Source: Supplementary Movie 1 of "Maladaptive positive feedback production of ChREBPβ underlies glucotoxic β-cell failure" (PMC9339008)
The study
The authors ask where the two isoforms of the glucose-responsive factor ChREBP (full-length ChREBPα and shorter ChREBPβ) are in β-cells, and what each does under glucose and metabolic stress.

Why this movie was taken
To follow endogenous ChREBP in living cells without antibodies. Rat insulinoma INS-1 (832/13) cells were CRISPR-edited to put mCherry (red) on the ChREBP N-terminus and eGFP (green) on the C-terminus. ChREBPα carries both tags (yellow where they overlap); ChREBPβ lacks the N-terminal part, so it is green only. Blue is DAPI, nuclei; tag signal over DAPI can look paler or whitish. Single panel, live confocal, one field, after the medium was changed from 2 mM to 20 mM glucose. It covers 0 to 10 h. The methods say every 10 min for 2 h, then hourly; the file has 60 frames, so the exact frame interval is uncertain. No clock or scale bar is visible in the frames supplied.

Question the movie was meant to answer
Does the location of the red and green signals, relative to the nuclei, change after glucose is raised, and do the two colours behave alike or differently over time?

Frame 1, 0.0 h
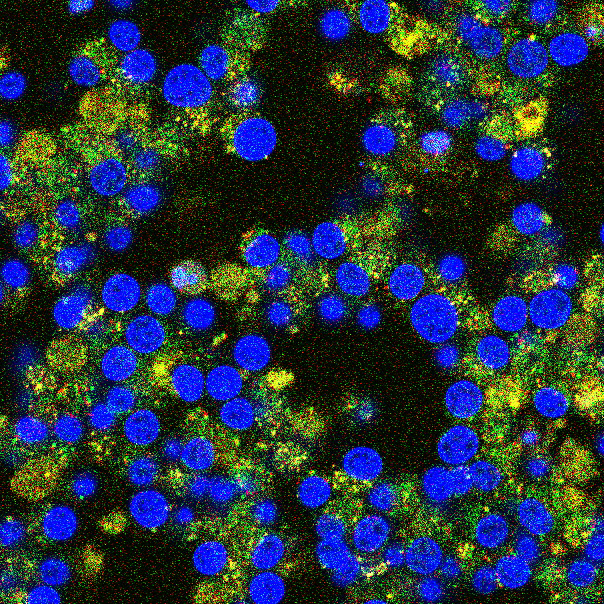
These INS-1 cells are glucose-sensing, insulin-secreting β-cells, and at the switch from 2 to 20 mM glucose they hold most of their tagged ChREBP outside the nucleus. From other work, ChREBPα is kept largely cytoplasmic in low glucose by its N-terminal inhibitory region, nuclear export and 14-3-3 binding. Glucose metabolites such as glucose-6-phosphate relieve this, and ChREBPα enters the nucleus, pairs with Mlx and activates metabolic genes. One target is the alternative promoter that makes ChREBPβ, which lacks most of the inhibitory region. The movie therefore asks whether the mCherry-eGFP protein moves first, and whether eGFP without mCherry later builds up in nuclei as new ChREBPβ.

For now, most DAPI-stained nuclei carry little of either tag, while the surrounding cytoplasm is grainy with both, as expected for resting ChREBPα. Some cytoplasm leans toward eGFP, but with signal this noisy that cannot be assigned to ChREBPβ. The brightest clumps, where both tags coincide, may be concentrated protein or partly autofluorescence. A few nuclei already show both tags over DAPI; these may be stressed or dying cells, or cytoplasm overlapping the nucleus in depth. Sparse eGFP speckle over other nuclei is close to noise, so this frame sets the mainly cytoplasmic baseline.

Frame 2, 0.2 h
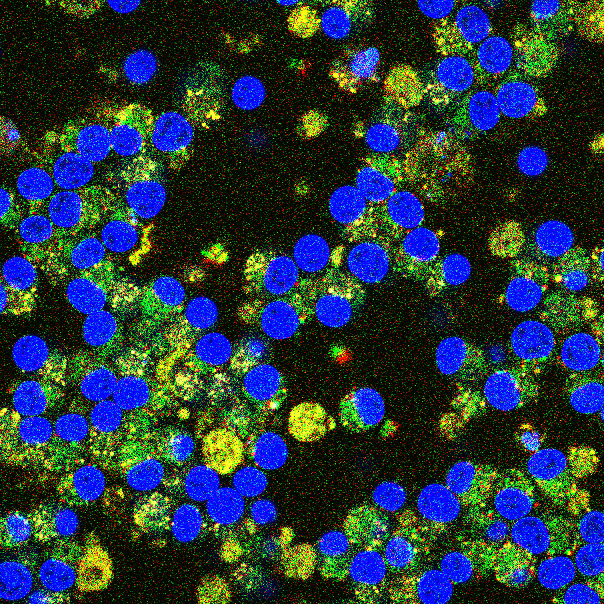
ChREBP in these β-cells has not clearly moved into the nucleus about ten minutes into high glucose. Both tags still fill the grainy cytoplasm and crowd against the nuclear edge, while most nuclei carry only sparse eGFP speckle near the noise level. Glucose metabolism has probably begun to rise, but releasing ChREBPα from cytoplasmic retention may take longer. New ChREBPβ would also need transcription and translation, so the cytoplasm leaning toward eGFP beside several nuclei is unlikely to report it yet.

The nuclei cannot be matched to those at 0 h, so the cells or focal plane have shifted, and brightness must be compared across the population rather than cell by cell. The intensely dual-labelled round bodies without DAPI are probably rounded or dying cells, or autofluorescent material. Small, irregular nuclei with both tags persist as a minority, which fits the earlier suggestion of stressed cells better than a shared glucose response.

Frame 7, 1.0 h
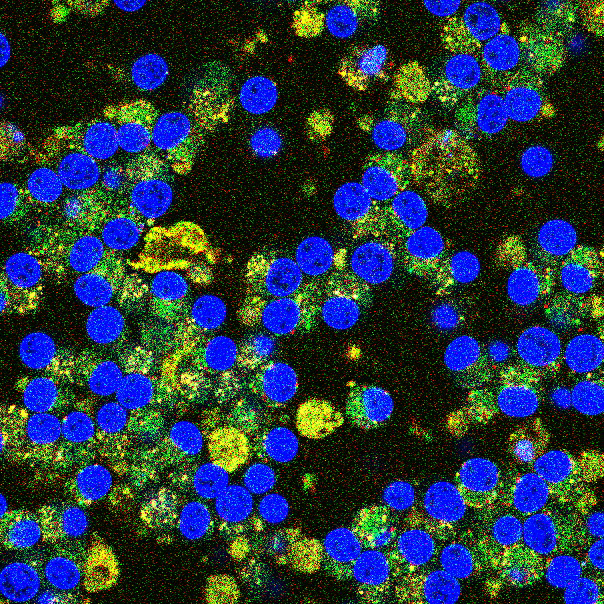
ChREBP in most of these β-cells is still cytoplasmic an hour into high glucose, with no population-wide nuclear entry of either tag. Neighbouring nuclei can now be followed from 0.2 h, and most keep only sparse speckle over DAPI while mCherry and eGFP stay granular around them. Any early release of ChREBPα is therefore too small, too brief or too uneven between cells to see here, and nothing indicates nuclear ChREBPβ.

Several nuclei that looked dual-labelled at 0.2 h have become plain DAPI discs as more of the nucleus came into focus. For those, cytoplasm overlapping in depth explains the signal better than the stress I favoured earlier; a few small, irregular nuclei do keep both tags and may still be dying cells.

The bright, ragged sheet beside one cluster lacks a nucleus, showing eGFP alone about ten minutes ago and both tags now. Such a switch is too fast for isoform turnover, so it is probably drifting cell debris, caught differently by the two channels.

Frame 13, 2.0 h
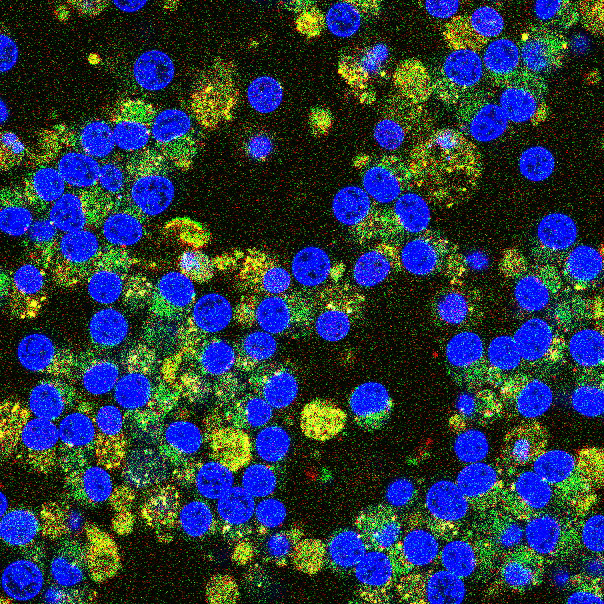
ChREBP in most of these β-cells remains cytoplasmic at two hours, but a minority of nuclei now carry more mCherry speckle over DAPI, and most of these nuclei are shrinking. Several nuclei in the central cluster and along the edges of the central gap were plain at 1 h. They gain this tint between about 1.5 and 2 h, and it lasts across successive frames. Most are contracting toward about three quarters of their former diameter, so cell stress or rounding accounts for the signal at least as well as ChREBPα entry; one marked nucleus is still close to full size. eGFP rises over the same nuclei, though less than mCherry and hard to see against DAPI. Both tags rising together is what intact ChREBPα would give, but so would cytoplasm leaking in. Nothing yet points to nuclear ChREBPβ alone.

One isolated cell shows its eGFP-rich cytoplasm swinging from one side of its nucleus to the other without filling it, so the loosely attached cell is probably rolling. The ragged sheet shrinks and reshapes between frames, supporting drifting debris.

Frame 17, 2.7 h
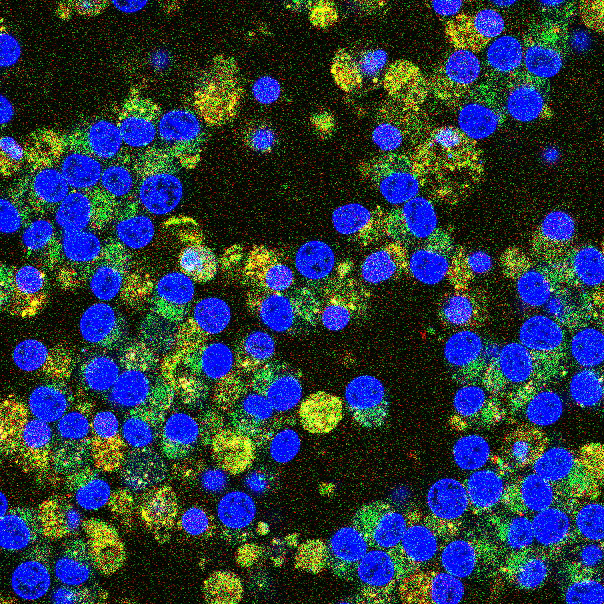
A larger minority of these β-cells now carries mCherry speckle over the nucleus, and the gain nearly always accompanies nuclear shrinkage, which weakens the case for glucose-driven ChREBPα entry. One nucleus at the lower edge of the central cluster contracts and gains mCherry stepwise over about 40 minutes, and a nucleus bordering the central gap behaves similarly. These cells may be condensing their chromatin under stress and losing the barrier that kept tag out, or the slice may now cut a nuclear cap with tagged cytoplasm above or below it. A few near-full-sized nuclei also gain speckle, so modest ChREBPα entry remains possible. eGFP climbs with mCherry over the contracting nuclei, more weakly at first, as either the intact protein or a general leak would give.

Other nuclei shrink and dim, two of them abruptly in the lower cluster between 2.4 and 2.5 h. Pyknotic nuclei usually stain brighter, so these cells are more likely leaving focus as they round up or shift, although death cannot be excluded. Most ChREBP remains cytoplasmic, with no convincing nuclear ChREBPβ.

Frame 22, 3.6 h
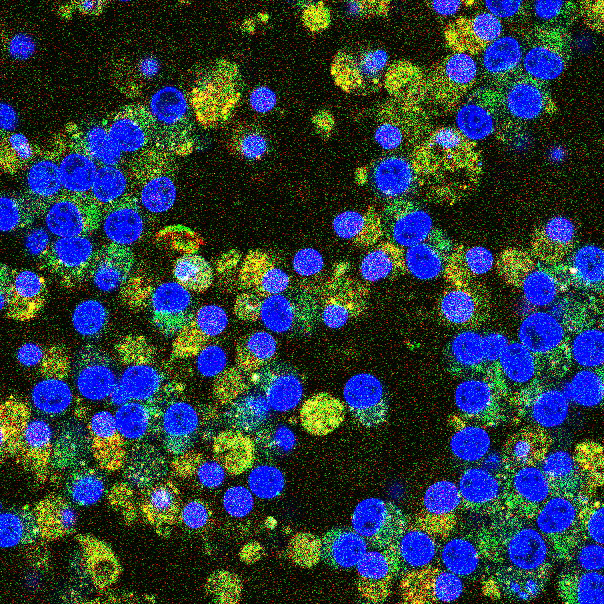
More of these β-cells gain both tags over the nucleus, mCherry most visibly, but mainly where the nucleus becomes smaller and rounder, so glucose-driven ChREBPα entry still cannot be separated from rounding or stress. The sequence is clearest in the cell bordering the top of the central gap: its nucleus contracts between 2.7 and 3.1 h, mCherry starts to rise at the first step, eGFP follows within 10 to 20 minutes, and both keep climbing to 3.6 h. Several other cluster-edge cells change similarly, whereas most large nuclei with visible nucleoli stay free of tag. An isolated nucleus in the upper gap carries mCherry with almost no cytoplasm in view, which weakens my overlying-cytoplasm explanation there and may mark a damaged cell.

Focus still matters: in the lower left cluster, a faint nucleus reappears full-sized and clean, while another fades beneath granular eGFP. That eGFP over DAPI is therefore probably cytoplasm rather than nuclear ChREBPβ. A compact nucleus with both tags also lies inside one granular cell, resembling the stressed minority. Overall, most ChREBP remains cytoplasmic, with no shared eGFP-only nuclear rise.

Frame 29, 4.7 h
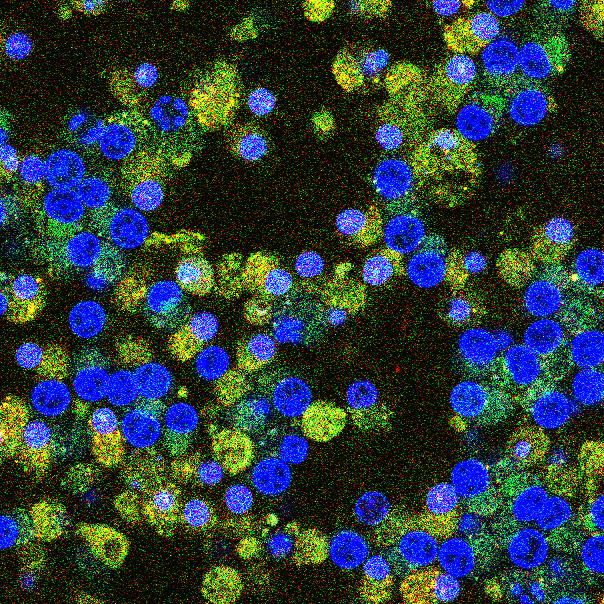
Some of these β-cells are now probably dying, and the gain of tag over nuclei tracks that better than glucose-driven ChREBPα entry. The isolated cell I had described as rolling keeps a large, tag-poor nucleus until about 4.4 h. Its chromatin looks patchy at 4.6 h, and by 4.7 h the nucleus has shrunk and carries mCherry with a smaller rise in eGFP, while its eGFP-rich cytoplasm begins to shift toward both tags. Nucleus and cytoplasm changing together within 10 to 20 minutes is hard to explain by focus alone or isoform turnover; a failing nuclear envelope, or rising autofluorescence, are possibilities. A cell at the lower edge of the gap contracts its nucleus over the same step but gains no mCherry there, so contraction does not always bring tag in at once.

Another nucleus bordering the gap breaks into lobes by 4.4 h, suggesting apoptotic fragmentation, and the one above the right cluster contracts stepwise. Meanwhile, most large nuclei remain nearly tag-free. Most compact nuclei by now carry both tags at least as strongly as the cytoplasm around them, with no shared eGFP-only rise to indicate nuclear ChREBPβ.

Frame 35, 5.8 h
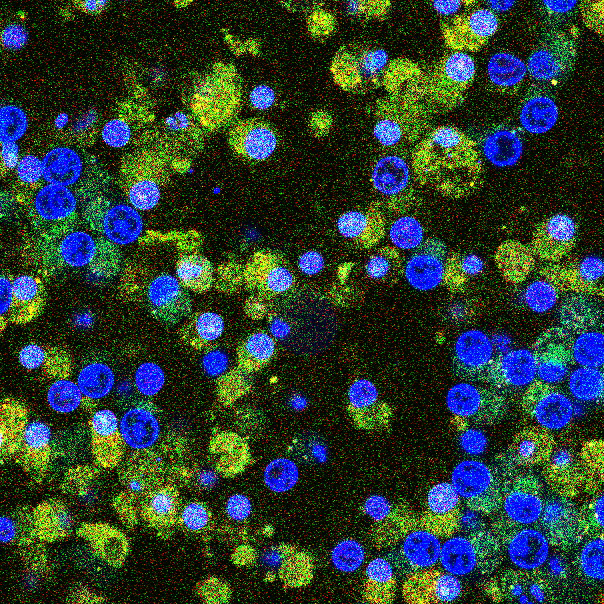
Nuclear contraction, probably marking cell death, is now spreading through these β-cells and remains the dominant change, rather than coordinated ChREBP entry into nuclei. In the central cluster, one nucleus contracts abruptly between 4.9 and 5.1 h, another between 5.3 and 5.4 h, and a third shrinks stepwise to a small remnant by 5.8 h. A neighbouring dual-labelled body breaks up between 4.9 and 5.3 h, probably a cell or large fragment disintegrating. An eGFP-leaning cell beside the gap loses most of its tag between 5.6 and 5.8 h, leaving a round, faintly DAPI-stained ghost; its membrane probably ruptured and protein leaked out.

The nucleus that had just contracted at the lower edge of the gap briefly shows eGFP with little mCherry, at 4.9 to 5.1 h, fading by 5.4 h before it becomes lobed. Its tag-poor remnant and fading eGFP-leaning cytoplasm suggest cytoplasm collapsing over a failing nucleus, more than stable nuclear ChREBPβ. In most compact nuclei both tags keep climbing, eGFP now the faster, which makes them look paler. Intact ChREBPα would carry both tags, but leakage through a failing envelope, or autofluorescence, would look similar. Most large nuclei remain nearly tag-free, and an eGFP-rich patch in the right cluster covers only part of a nucleus, so it is probably overlapping cytoplasm.

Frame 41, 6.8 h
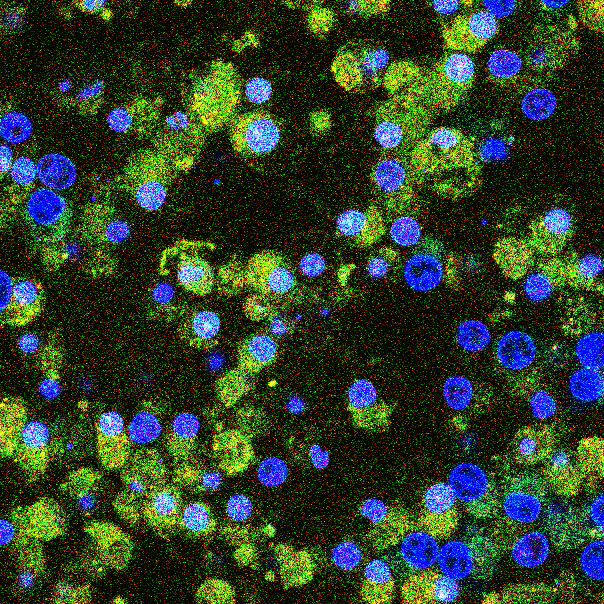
Nuclear contraction is now sweeping through the surviving patches of β-cells, which affects how the two tags can be read. In the left cluster, two cells keep large, tag-poor nuclei and eGFP-leaning cytoplasm until 5.9 h. By 6.1 h both nuclei have contracted together, and by 6.3 h one carries mCherry speckle while the cytoplasm around it looks dual-tagged. Three cells below contract over the same step, and two then fade as they detach, leave focus or disintegrate. The cell beside the debris sheet shrinks by 6.3 h and loses its eGFP-leaning cytoplasm. Such groups could share a local stress, perhaps phototoxicity, DAPI or the chamber, and high glucose cannot be excluded. Nuclei have been contracting steadily since about 1.5 h, however, so a few coincident neighbours need no common trigger. About one nucleus in six is still large.

My opening view of dual-tagged cytoplasm as resting ChREBPα now looks doubtful: intact cells mostly lean toward eGFP, and dual signal rises at contraction, so much of it may be autofluorescence. The right cluster's eGFP patch disappears as nuclei there shrink, so it gives no support for nuclear ChREBPβ.

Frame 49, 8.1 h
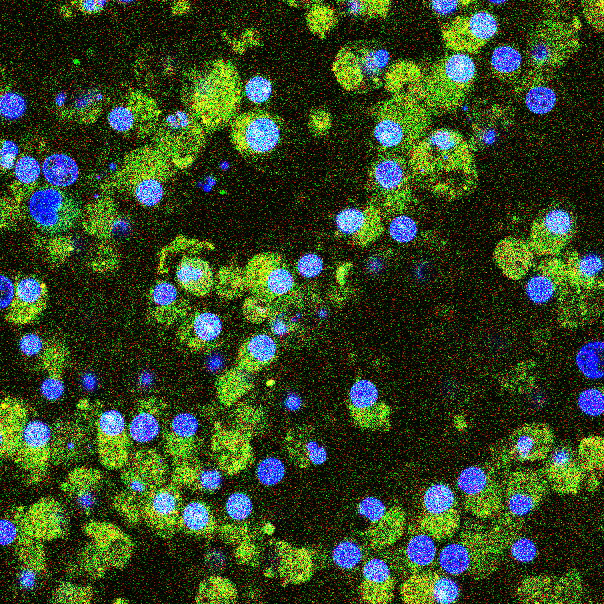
Contraction has now reached most of the β-cells that still looked healthy, leaving few intact cells in which ChREBP movement could be judged. In the right cluster, two large nuclei beside the gap shrink and dim abruptly between 6.8 and 6.9 h, and others follow by 7.3 h. They nearly vanish while neighbours stay sharp, so these cells probably detach, leave focus or disintegrate.

Lower in the cluster, two tag-poor nuclei contract between 6.9 and 7.3 h and gain mCherry speckle, while their eGFP-leaning cytoplasm becomes dual-tagged by about 7.5 h. This repeats the earlier sequence, strengthening the link between dual signal and cell collapse, through leakage or autofluorescence. One of an adjoining pair at the edge contracts between 7.6 and 8.0 h while its partner stays large, so timing differs even between neighbours.

Cells that condensed earlier hold their shape, but both tags go on brightening over their nuclei. A left-cluster survivor keeps a large nucleus beside eGFP-leaning cytoplasm. Between 6.8 and 8.1 h eGFP over this nucleus rises modestly while mCherry barely changes. The direction is the one ChREBPβ would give, but the nucleus stays dimmer than the cytoplasm curling around it, so overlapping cytoplasm is likelier.

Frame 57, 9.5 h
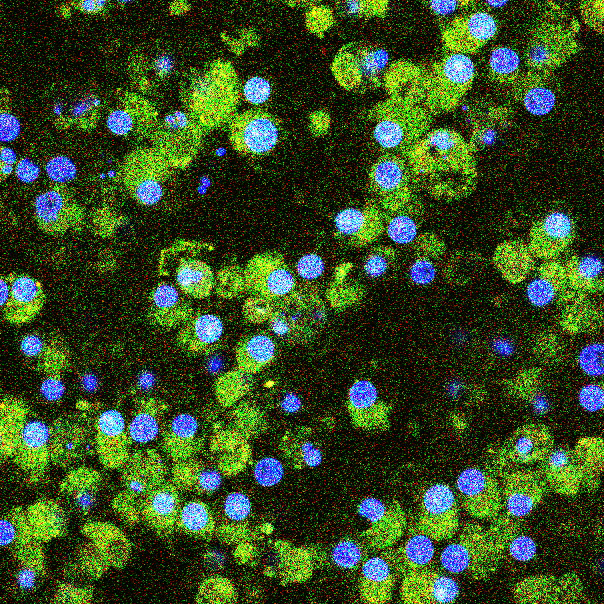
The last clearly intact β-cells in view now follow the others into collapse, so little glucose-responsive ChREBP movement remains to be read. The left-cluster survivor still has a large nucleus at 8.3 h, though its interior already looks hollow. By 8.5 h the nucleus has contracted, and by 8.6 h the eGFP-leaning cytoplasm looks dual-tagged; mCherry and eGFP then climb together over the nucleus. The nucleus above it shrinks over the same step, and the large one at the right edge contracts between 8.8 and 9.0 h. This again ties dual signal to cell failure, through leakage or autofluorescence. The survivor's slight eGFP lead before contraction gives way to both tags, so it does not become the bright eGFP-only nucleus that ChREBPβ alone should give.

Several faint, compact nuclei in and around the central gap sharpen by 9.0 to 9.5 h, some with cytoplasm. At least some cells I thought had detached or disintegrated had probably only left focus and are settling back. Most condensed cells keep their shape and position while eGFP over them still creeps up.

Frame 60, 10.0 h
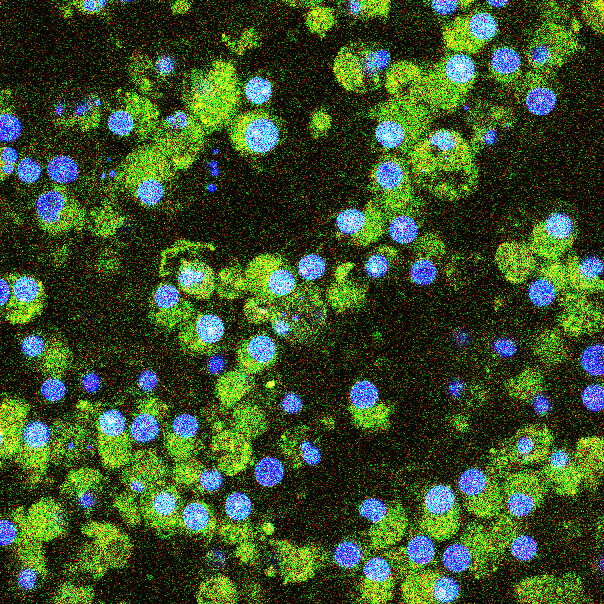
Most of these β-cells have stopped changing. Their compact nuclei and adjacent tagged cytoplasm stay in place through the last half hour, with no further movement of either tag. The clearest event is in the upper left gap, where a small group of DAPI bodies, a two-lobed remnant with a third piece drifting beside it, rearranges into a row of three by 10.0 h. They are probably loose apoptotic fragments that had already come apart. A faint nucleus at the right of the central gap also sharpens, fitting cells settling into focus.

The final distribution is uneven, but essentially every compact nucleus now carries both tags above the level seen in intact nuclei; they differ in how much eGFP they have, and those with most look palest. From other work, ChREBPβ is constitutively nuclear (PMC8102921), so the eGFP could include it. Leakage and autofluorescence could look similar, as could DAPI itself, which can convert to green- and red-emitting forms under violet light (PMC6392149). Many condensed cells keep cytoplasmic tag and there is no viability marker, so how many are dead is unknown. The movie shows late tag over shrunken nuclei, but cannot separate glucose-driven ChREBP entry from stress.

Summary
ChREBP couples glucose metabolism to transcription in β-cells. From other work, glucose metabolites activate ChREBPα, which induces the shorter, constitutively nuclear ChREBPβ (PMC8102921). Here, both tags lay mostly outside DAPI-stained nuclei while those nuclei stayed large: mCherry over them stayed near background and eGFP well below the cytoplasm, through about 7 h. From about 1.5 h, individual nuclei contracted to roughly three quarters of their diameter, usually within one to three frames, and both tags then rose over them. mCherry led by about one frame, eGFP followed, and both kept climbing for hours. By 4.7 h most compact nuclei carried both tags at least as strongly as the nearby cytoplasm.

Contraction accumulated steadily and emptied the pool of intact cells. Large nuclei were about 75% of those in view at 1 h, 40% at 4.7 h, 17% at 6.8 h and nearly none by 9 h. Some nuclei fragmented, suggesting apoptosis, but many condensed cells kept cytoplasmic tag, so their viability is unknown. Tag redistribution and cell stress therefore ran together.

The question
Partly. The location of both signals changes, but cell by cell at nuclear contraction, with no shared entry into intact nuclei and no early response by 1 h. The two colours behave largely alike. mCherry leads slightly at contraction, then eGFP grows faster. The same shift toward eGFP occurs in tagged regions outside nuclei, whose mCherry-to-eGFP ratio peaks near 2.7 h and falls by about 30% by 10 h, closely matching nuclei. The late eGFP gain over nuclei is therefore not specifically nuclear, and I would not read it as ChREBPα entering first and ChREBPβ later. Brief or weak eGFP-biased signal appeared in single nuclei (4.9-5.1 h, and one survivor before 8.3 h), but overlapping cytoplasm could explain it. Leakage, autofluorescence, mCherry bleaching and DAPI photoconversion remain possible. Without a low-glucose control, the movie cannot attribute these changes to glucose or assign eGFP to ChREBPβ.

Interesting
First, intact nuclei exclude both tags and lose that exclusion as they contract. Envelope failure is one explanation; glucotoxic stress, phototoxicity or chamber conditions could start it. I am confident of the link, not its cause. Compare 2 mM glucose, an osmotic control and unilluminated or DAPI-free wells, with caspase and membrane-integrity reporters and an inert nuclear-excluded protein.

Second, cytoplasm shifts from eGFP-leaning toward dual-tagged around contraction, as in single cells at 4.6-4.9 h and 8.3-8.6 h. This is too fast for isoform turnover, so autofluorescence or altered fluorophore brightness (for example through pH) seems likelier. I am fairly confident of it in several cells, although across all contracting cells the shift is small. Image unedited and single-tag cells, with spectral unmixing.

Third, eGFP signal keeps rising for hours in cells that look collapsed, both in nuclei and outside them. New ChREBPβ would need living cells and should favour the nucleus. Changing autofluorescence could brighten whole cells; DAPI converting to a green emitter under violet light (PMC6392149) could add to nuclei but not explain the cytoplasm. I am confident of the rise and unsure of its source. Repeat it in untagged cells with and without DAPI, and in cells whose ChREBPβ promoter is disabled.

